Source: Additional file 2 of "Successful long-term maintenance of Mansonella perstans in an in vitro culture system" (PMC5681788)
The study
The authors collect infective third-stage larvae (L3) of the human filarial nematode Mansonella perstans from Culicoides midges 12 days after the midges fed on an infected donor. They place the larvae in 48-well plates on a confluent layer of monkey kidney epithelial cells (LLC-MK2), in DMEM with 10% foetal bovine serum and antimicrobials, at 37 °C and 5% CO2, and check them daily.

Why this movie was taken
It is one of four recordings of the cultures, at days 20, 30, 40 and 50; this one is day 30. Single panel, transmitted light on an inverted microscope, no fluorescent marker or stain described, 10× magnification. No drug or comparison treatment. Frame rate, real duration and scale are not stated, there is no printed clock or scale bar, and many frames are duplicates. In the study, motility was scored by eye: 0, no movement; 1, intermittent shaking of head and tail; 2, whole worm moving on one spot; 3, vigorous movement.

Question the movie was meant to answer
What is the state of the worms at day 30 of culture, and do they move, and if so how?

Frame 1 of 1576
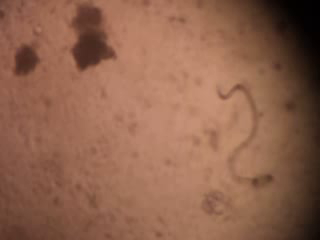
A single *Mansonella perstans* worm lies in the culture with monkey kidney cells after 30 days outside its midge, its body held in a smooth series of opposing bends. In nematodes generally, such bends arise when longitudinal muscle shortens on one side while motor neurons inhibit the other. The pressurised body fluid and elastic cuticle resist that shortening, because there is no circular muscle to restore length. The clean, unkinked outline therefore fits an intact, pressurised worm, but one still frame cannot show that its muscles are working, since a dead worm can also stay curved.

In the human host, the infective L3 would moult to L4 and grow toward adulthood. Here, serum and the LLC-MK2 layer stand in for that host, probably supplying nutrients and secreted factors. The feeder layer appears only as faint, grainy texture, so its health cannot be judged, and the dense clumps away from the worm are probably detached cells or debris. One end of the worm finishes in a short piece with a pale centre and a dark point at each side, probably a tight terminal loop seen partly edge-on, though attached debris cannot be excluded from one frame. The stage cannot be settled here. The coming frames test whether the worm moves at its ends only, along its whole body, or vigorously.

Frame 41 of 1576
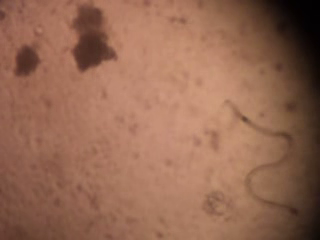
The worm is alive and driving its whole body. Between these frames it nearly straightens, curls one end into a hook, then throws new opposing bends along its length, while the surrounding cells and debris stay put, so drift cannot explain the movement. This exceeds head-and-tail shaking and fits vigorous whole-body motility, although the unknown frame rate prevents a speed estimate. The worm shifts only modestly, probably because it thrashes in fluid with little to push against.

In *C. elegans*, cholinergic motor neurons excite muscle on one side and activate GABA neurons that inhibit the muscle opposite (PMC2787625). Repeated bend reversal here implies that comparable neuromuscular control and energy supply still work at day 30.

The worm also bends in depth: parts blur, and it looks shorter when straightest. The tight loop at one end opens out, and its two dark points vanish as that stretch extends. They therefore mark steeply tilted bends, where light crosses more tissue, and similar dark spots come and go elsewhere along the body.

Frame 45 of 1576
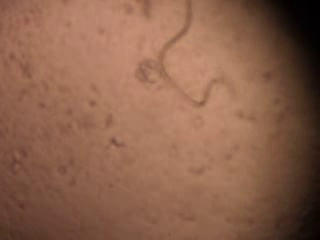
The worm keeps reshaping its whole visible body, so its motor system is still switching which muscles shorten. The operator has moved the dish, so the large displacement and the loss of the dark clumps are not biological. The round, grainy body beside the worm and a nearby debris fragment keep their spacing, and they serve as landmarks.

Measured against them, the worm has really moved: its mid-body bend now lies right beside the grainy body, though one view cannot show whether they touch. The stretch toward the nearer end, almost straight before, has folded into a tight bend followed by an opposite one. Local longitudinal contraction, with relaxation opposite, probably made this fold, and the curve stays smooth rather than creased.

That end now fades out of focus, probably lifted off the cell layer, and its dark tip is gone, which supports my view that the dark spots come from tilt. The worm still occupies much the same patch, so this is bending more than travel. Its other end is out of view.

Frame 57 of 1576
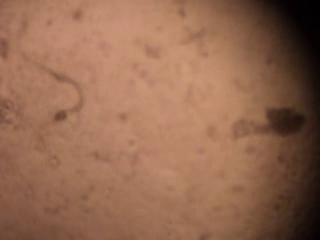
The worm goes on bending its whole visible body, and its hooked stretch now swings strongly in depth as well as sideways. The operator has moved the dish again, which brings a dark clump into view, probably cells or debris. Relative to the grainy body and the small ring-shaped object nearby, the worm's mid-body has drawn away from the grainy body it lay beside, and its tight fold has opened into a broad hook.

Once the dish is still, the dark point where the hook seems to finish draws back from the ring while the stretch behind it shifts, so this movement is the worm's own. The point shortens from a streak to a compact spot, and a faint, blurred stretch appears to run on beyond it toward the ring. The spot is therefore probably a bend turned steeply toward the viewer, with the last part of the body out of focus, rather than the tip itself. Muscle contraction is probably shifting between dorsal and ventral sides along the body, with tilt or roll carrying the bends out of the culture plane. The worm stays beside the same landmarks, so net travel is still small.

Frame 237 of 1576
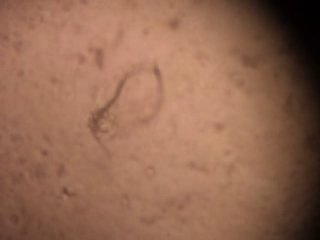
The worm keeps up whole-body movement and repeatedly rebuilds its posture, so its muscles and nerves show no visible sign of flagging over this interval. Measured against the grainy body and the ring, it passes from a broad, open curve to a diagonal, shallow S. Later it makes a tight hook below the grainy body, then a wide hook opening the other way. In between, most of its length fades from focus, probably because it lifts or rolls out of the culture plane. Contraction is therefore probably alternating between opposite muscle fields along the body, not locked in one.

The worm's outline now crosses the grainy body, after lying clear of it several times. The overlap may be contact or only projection, so a loose entanglement can be neither shown nor excluded. The grainy body keeps its spacing from the ring, so it is probably stuck to the cell layer. The worm sweeps around this neighbourhood but does not leave it, which places its motility between the study's scores 2 and 3. The dark point at the top of the loop could be a tip or a steep bend.

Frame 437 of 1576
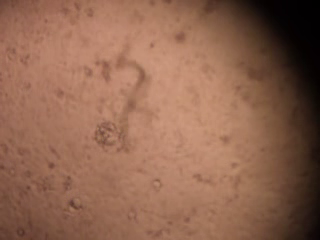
The worm keeps bending vigorously, with no visible decline. Relative to the stationary grainy body, it loops to one side, lies diagonally with a sharply folded end, throws a large loop to the opposite side, spreads into a broad arch, foreshortens and then forms the present hook. Such varied reversals imply that muscle activation is still being redistributed along the body. When foreshortened, it shows short dark segments, probably where light crosses more tissue in steeply tilted regions.

A refocus midway sharpens the cell-layer debris and grainy body but blurs the worm, so much of the worm is probably moving in the medium above the cells. Its loss of contrast is therefore not weakening. The grainy body now resolves as a rounded cluster, probably of cells, with no clear movement of its own.

The worm's outline returns over this cluster again and again, so loose entanglement remains possible, although the overlap may be only projection.

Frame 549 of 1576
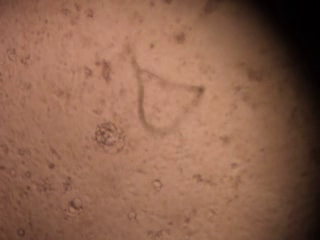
The worm moves between near-maximal coiling and broad extension, so its muscles can both bend the body tightly and release it. It bunches into a dense coil with one trailing end, folds into a steep zigzag, loops over the cell cluster, stretches out with a coil at one end, and now opens into a wide loop whose limbs appear to cross. Strong one-sided contraction probably makes the coils, while relaxation, opposing muscle, internal pressure and cuticle elasticity reopen them. Smeared, doubled outlines suggest rapid movement, though defocus contributes.

This variety leans toward score 3, although the worm still stays local. It lies clear of the unmoved cluster several times, weakening my entanglement idea, so fluid thrashing with little traction explains the poor travel better. The dark corner now has body on both sides, supporting a steep bend rather than a tip. The faint streak beyond the upper limb persists when the worm is elsewhere, so it is probably debris and cannot mark a worm end.

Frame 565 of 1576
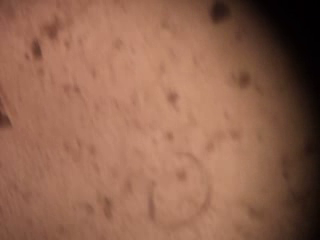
The worm turns a deep three-dimensional bend into a broad, nearly circular curve, so its muscles still reverse and release bends strongly. It first foreshortens into a short oblique stretch, then appears as an arch and a separate straight limb. Soon after, one continuous outline joins them, so these were parts of one worm linked by an out-of-focus bend rather than two animals. The trailing part then folds toward the hook, probably as local contraction spreads or shifts along the body.

The operator also moves the dish, smearing some views, but the debris keeps its spacing. Against it, the worm has shifted about one loop-width away from the cell cluster, which is now out of view. This modest net movement further weakens loose entanglement and fits thrashing with poor traction. The spot inside the loop and the dark point on its inner limb match older debris, so neither marks anatomy or a worm end.

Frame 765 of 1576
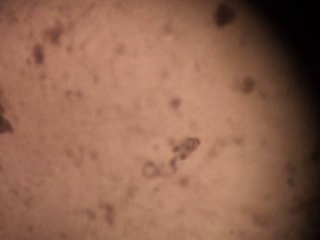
The worm collapses from broad extension into a dense bunch, so it can still recruit strong contraction along most of its body. With the debris holding still, it opens from the loop into a long zigzag with a sharply turned end, forms a deep S, and straightens one limb while hooking its end. It then reaches obliquely before packing into tight folds with a small loop at one side. Its pressurised body and cuticle could not shorten this much, so the compact outline must be folding or coiling, partly seen end-on. The dark spots are probably steep bends or crossings.

Neighbouring segments probably contract on different sides, giving tight alternating bends or a helix. As the worm packs down, its outline changes much less from frame to frame than when it was extended, so bunching is a slower phase than the sweeping bends before it. The bunch is fairly sharp while the cell layer is blurred, supporting movement in the medium above it. Separate limbs seen beforehand leave no second worm behind, which favours one animal. Repeated coiling and re-extension fit score 3 better than 2, despite little net travel.

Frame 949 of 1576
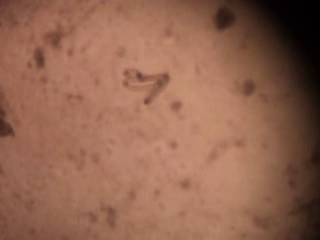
The worm completes another cycle from compact folding to full extension and back, so its strong contractions stay reversible and show no visible fatigue. The dense bunch loosens into a folded stretch with a small loop, opens into a long hooked curve, crosses itself in a loop, and forms one nearly straight limb beside a tight S. It then spreads into a broad S before folding into the present zigzag. Adjacent regions probably contract on opposite sides to make the folds, then relax, letting pressure, cuticle and opposing muscle reopen them.

Such work needs a steady ATP supply. In *Brugia*, a related filaria, glycolysis is a primary metabolic pathway (PMC6791551), so glucose in the DMEM probably helps fuel this activity.

Against fixed debris, the worm now lies about a third of its extended length from the last bunch. Thrashing may have carried it there, although gentle flow above the cell layer could contribute. Activity still fits score 3.

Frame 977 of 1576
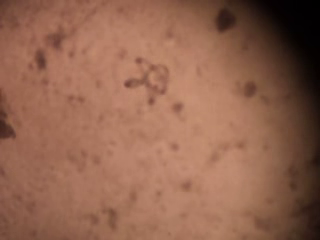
The worm stays tightly folded while it shifts its bends to new places along the body, so compact packing is an active state rather than a locked spasm. It is also a slow one: only about a sixth of the outline changes every three frames, against about two-thirds when the worm is extended. Against the steady debris, the zigzag closes into a bundle of parallel limbs, then sends out a long, smooth hairpin from a dense knot. The hairpin swings round as the knot loosens and tightens again, before the bundle opens step by step into a central ring with several projecting lobes.

Short stretches of longitudinal muscle probably contract on different sides at once, while the hairpin's straighter limbs relax or have balanced tension. A worm has only two ends, so at least one of the three lobes must be a fold; the narrow, club-shaped one looks like a hairpin seen partly edge-on. The overlaps hide the body's full path, so I cannot tell head from tail.

The worm hardly leaves its patch, probably because pushes from opposing folds largely cancel. This remains whole-body movement with strong bending, though gentler than the sweeps before it.

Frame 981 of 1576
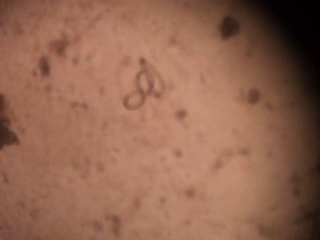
The worm unpacks part of its bundle in small steps, opening one tight fold while reshaping the rest, so its bends remain under separate local control. The narrow club-shaped lobe widens first, then becomes a round loop, and the central ring narrows into a second loop beside it, forming a figure-eight. This strongly supports my reading of the club as a hairpin seen partly edge-on. Its dark end fades as it opens, as expected if the body there was turned steeply along the light path.

Against the debris, which only shifts together with the dish, the new loop swings away while the opposite dark lobe draws in toward the bundle. Muscle on the inside of the hairpin probably relaxes as the fold rolls into the culture plane; rotation alone could explain part of the widening, but not the whole rearrangement. The dark point at the far side persists and could still be a tip or a steep bend. The worm is reshaping its whole length but still slowly, and it travels little.

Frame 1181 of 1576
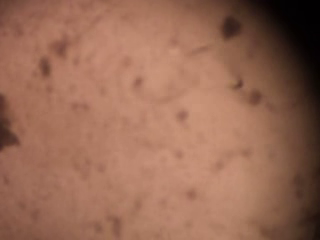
The worm releases its compact figure-eight into long, sweeping bends, so its body wall muscles still alternate between tight folding and near-full extension, and its movement speeds up again as it opens. Against the stationary debris, it opens into an S with a sharply folded trailing part, draws two limbs together into a Y-like fold, then swings them into a long hairpin toward a dark clump. This clump lies beyond the bundle on the side away from the worm's starting area, and is not the pair of clumps seen at the start. At the hairpin's apex, two limbs meet at a dark point, supporting my view that such points can be steep bends rather than tips. The worm then spreads into an S and curls into a hook.

Refocusing midway sharpens the cell layer while blurring the worm, again placing much of it above that layer. With focus raised again, only a faint arc, a short oblique stretch and a sharp hook remain, probably parts of one worm extending steeply through the medium. Their connections are not clear enough to confirm this.

The worm has moved from its bundle toward this clump, perhaps through thrashing or gentle flow. Its vigor still fits score 3, and its fading contrast does not indicate fatigue.

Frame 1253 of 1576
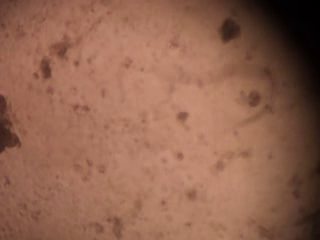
The worm keeps thrashing in three dimensions, so its muscles still switch quickly between sharp folding and long extension. The separate faint pieces seen before give way to one continuous zigzag, supporting my reading of them as parts of a single worm. It then opens into a long S with one end hooked, foreshortens around a dark point, stretches out past the rounded body nearby, and folds into a straight limb with a loop beside it.

At the dark point, a sharper stretch appears to meet a blurred loop, as expected where the body turns steeply along the light path, although a crossing could look similar. Bends probably form as local longitudinal contraction shifts around and along the body, tilting it out of one plane.

Refocusing now sharpens the debris on the cell layer and leaves the worm as a broad, faint curve around the rounded body, so it is still mostly in the medium above. The debris keeps its spacing while the worm stays in this neighbourhood, so vigorous movement with little travel continues to fit score 3.

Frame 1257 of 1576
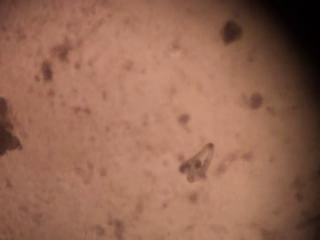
The worm is again tightly folded in the medium, and its muscles go on reshaping the folds. The faint, broad curve around the rounded body gives way in a single frame to a sharp, compact bundle well away from it. Focus changes at the same step, so footage was probably skipped, and I cannot infer the speed or route. The debris stays in place but is now blurred, which again puts the worm above the cell layer.

Over the next few frames the bundle loosens. Its narrow upper hairpin widens, two of its corners move slightly apart, and the broad lower loop narrows into a short, rounded lobe. Muscle inside the hairpin is probably relaxing while the neighbouring stretch contracts or rolls. The hairpin's limbs meet at a dark apex, as expected at a steep bend. The dark central spot could be a limb seen end-on, a crossing or a tip. This small rearrangement adds to the evidence for score 3 without settling it alone.

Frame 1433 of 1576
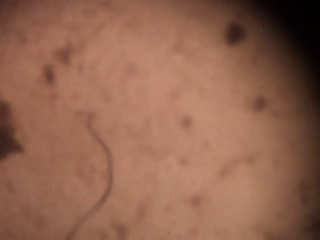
The worm unpacks from its tight bundle into long, open bends and shifts back toward the paired dark clumps seen at the start, so its muscles can still release strong folding and rebuild new curves. Against nearly stationary debris, it first foreshortens into an oblique stretch beside a small dark speck, spreads into a faint S, then forms a sharp corner with a hooked trailing part. A narrow hairpin follows. The worm then briefly packs into another small knot with a loop, before this opens through a V-shaped fold and the visible part relaxes into one broad curve running out of view.

Inside each bend, contracting longitudinal muscle probably relaxes as opposing or neighbouring stretches take over. The separate piece below the V is probably the same worm, joined out of focus, but no connection is visible. As focus rises, the debris blurs and the worm sharpens, again placing it above the cells.

No visible part remains at the bundle's site, and the worm's visible centre has shifted by roughly two-fifths of a body length, so this is more than uncurling. Thrashing, perhaps helped by gentle flow, could carry it. Vigorous whole-body activity still fits score 3.

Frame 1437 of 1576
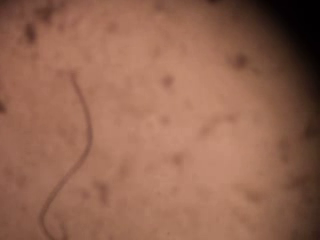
The worm reshapes only modestly here, holding a long, open S while it straightens the stretch near its visible end. The dish moves and carries all the debris with it. Measured against that debris, the small kink near the worm's end smooths out almost at once, and the main bend's apex slips slightly farther along the body, while the end itself stays nearly in place. Muscle on the inside of the kink probably relaxed, letting pressure and cuticle straighten it, although a slight roll could look the same.

The shift of view reveals that the body continues into an opposite bend and then a hook, so my "broad curve" was only part of an S. Opposite sides of neighbouring stretches are probably contracting. A short limb beyond the hook may be the body folding back, but the join is out of view. The faint smudge beside the visible end moves with the debris, so it is not worm anatomy. This quieter moment does not by itself indicate fatigue.

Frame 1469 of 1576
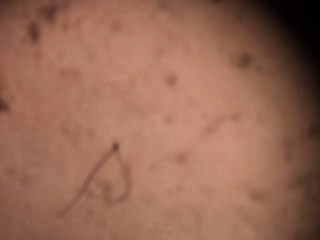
The worm goes straight on with another run of large bends, so the quieter moment lasted only a few frames and says nothing about fatigue. Measured against the debris, its visible end first hooks to one side while the body foreshortens, then flicks to the opposite side as the worm reopens into a long S. Muscle on opposite sides of that end region probably contracted in turn, although a roll of the body could also reverse the hook.

The end then fades and draws back, leaving the smudge where it had been. The worm folds into a narrow hairpin, swings out a wide loop with a trailing limb, and tightens into the present bent loop. At its dark apex, a sharper limb meets a fainter one, again fitting a bend steeply tilted through the medium rather than a tip. The forked fragment inside the loop was there beforehand, so it is debris.

Repeated whole-body reshaping with modest travel still fits score 3.

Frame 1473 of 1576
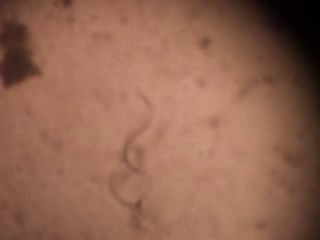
The worm opens its tight loop into a chain of alternating bends, so its muscles again release one strong fold while curving neighbouring stretches in opposite directions. The dish moves and brings the paired dark clumps from the start back into view, but measured against the debris the reshaping is the worm's own. The dark apex disappears: the worm first reaches past its site in an open hook with a narrow, dark end, then that end flicks the opposite way and thins, making an S. Muscle inside the sharp bend probably relaxed before opposite sides of the end region contracted in turn, perhaps with some roll.

Body now lying beyond the old apex supports a steep bend there, although forward sliding of a tip is possible. Farther along, the worm curves into a rounded loop, ending at a dark junction that could be a crossing or another steep bend. The blurred tangle just beyond lies exactly where the rounded, grainy cell cluster should be relative to the forked fragment, so it is that cluster and not folded body. The worm is therefore back in the neighbourhood where the recording began. Whole-body activity still fits score 3.

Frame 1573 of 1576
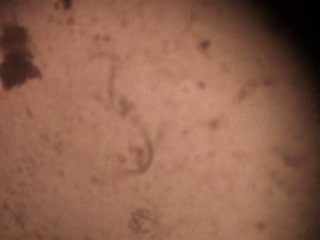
The worm is still thrashing strongly as the recording nears its end, so its neuromuscular system has kept reversing bends with no visible decline. Against fixed debris, it draws its alternating bends into a narrow loop, extends into a long limb with a hooked end, and folds into a sharp V with a loop beyond. It then foreshortens, reopens into an S with a tight loop at one end, and finally spreads into a broad hook around the forked fragment. Local longitudinal contraction and release, with roll or tilt, probably produce this sequence.

The rounded cell cluster stays put when the worm leaves it. Refocusing now resolves its texture and sharpens the debris but fades the worm, so the separate faint limb is probably its continuation above the cell layer.

Day 30 therefore shows a live worm with vigorous, mostly local movement, best matching score 3. Motility alone cannot show whether it has moulted or grown, or how other worms fared.

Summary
The worm bends by shortening longitudinal muscle on one side against its pressurised body and elastic cuticle. Relaxation, opposing muscle and stored elastic force then reopen the bend. In *C. elegans*, cholinergic neurons excite muscle and drive GABA neurons that inhibit the opposite side (PMC2787625), and similar control probably operates here.

Frame 1 shows smooth bends, and by frame 41 changing posture proves the worm is alive. Whole-body reshaping continues to frame 437, where focus shows much of the worm lying above the cell layer. It forms tight coils by 549, packs into dense bundles near 765 and 977, opens into long curves by 1181, and is folded again at 1257. Large bends continue from there to 1573, with only a few quieter frames near 1437. Movement is slower in the longer bundled spells: the outline changes by about a fifth every three frames, against roughly half to three-quarters when extended. Each time, fast sweeping resumes.

Relative to fixed debris, the worm wanders a little over half a body length from its starting area by 977 and about 0.6 body length by 1181–1253. By 1573 it is back beside the same forked fragment and near the same cell cluster as in frame 1. Activity shows no lasting decline.

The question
The movie clearly answers whether this worm moves: it is alive and bends vigorously along its whole body at day 30. Frames 1–41 establish movement independent of the debris. Frames 549, 765–981 and 1181 show repeated coiling and extension, and 1469–1573 show it persisting. I would give score 3. A later *Loa loa* study with a 0–3 scale reserves 2 for sluggish shaking on one spot and 3 for vigorous movement with migration (PMC5930665); this worm's sweeps and half-body-length wandering fit 3, although it stays in one neighbourhood and no real speed can be measured.

It answers the worms' overall state only partly. One worm is followed, with no second clearly seen, so survival across the culture is unknown. Stage, moulting, growth and feeder-cell health cannot be judged.

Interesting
1. The worm leaves its starting area and returns (frames 1, 977, 1257, 1573). This could be undirected thrashing, circulating flow or attraction to the cell cluster. The return is well supported by landmarks; its cause is unknown. Track live and killed worms, with and without clusters, under a fixed camera.

2. The worm works largely above the feeder layer (437, 1181, 1573). It may therefore use soluble factors more than continuous cell contact; in *Loa loa*, LLC-MK2 cells improve L3 survival (PMC5930665), but by what route is not shown here. I am fairly confident of its position, but the benefit is a guess. Compare direct co-culture, transwell separation, conditioned medium and cell-free medium for survival and moulting.

3. Dense, slowly changing bundles (765, 949–981) alternate with fast extension. These could be distinct motor states, responses to light or cooling during filming, or imperfect coordination; in *C. elegans*, some neural defects cause coiling. Coiled worms also appear in the day 20 recording, and the day 40 worm often forms a regular helix, so coiling is not peculiar to day 30. The slowing is measured per frame, so uneven recording could contribute. Use timed recording at constant 37 °C, vary the light, and compare freshly collected L3.

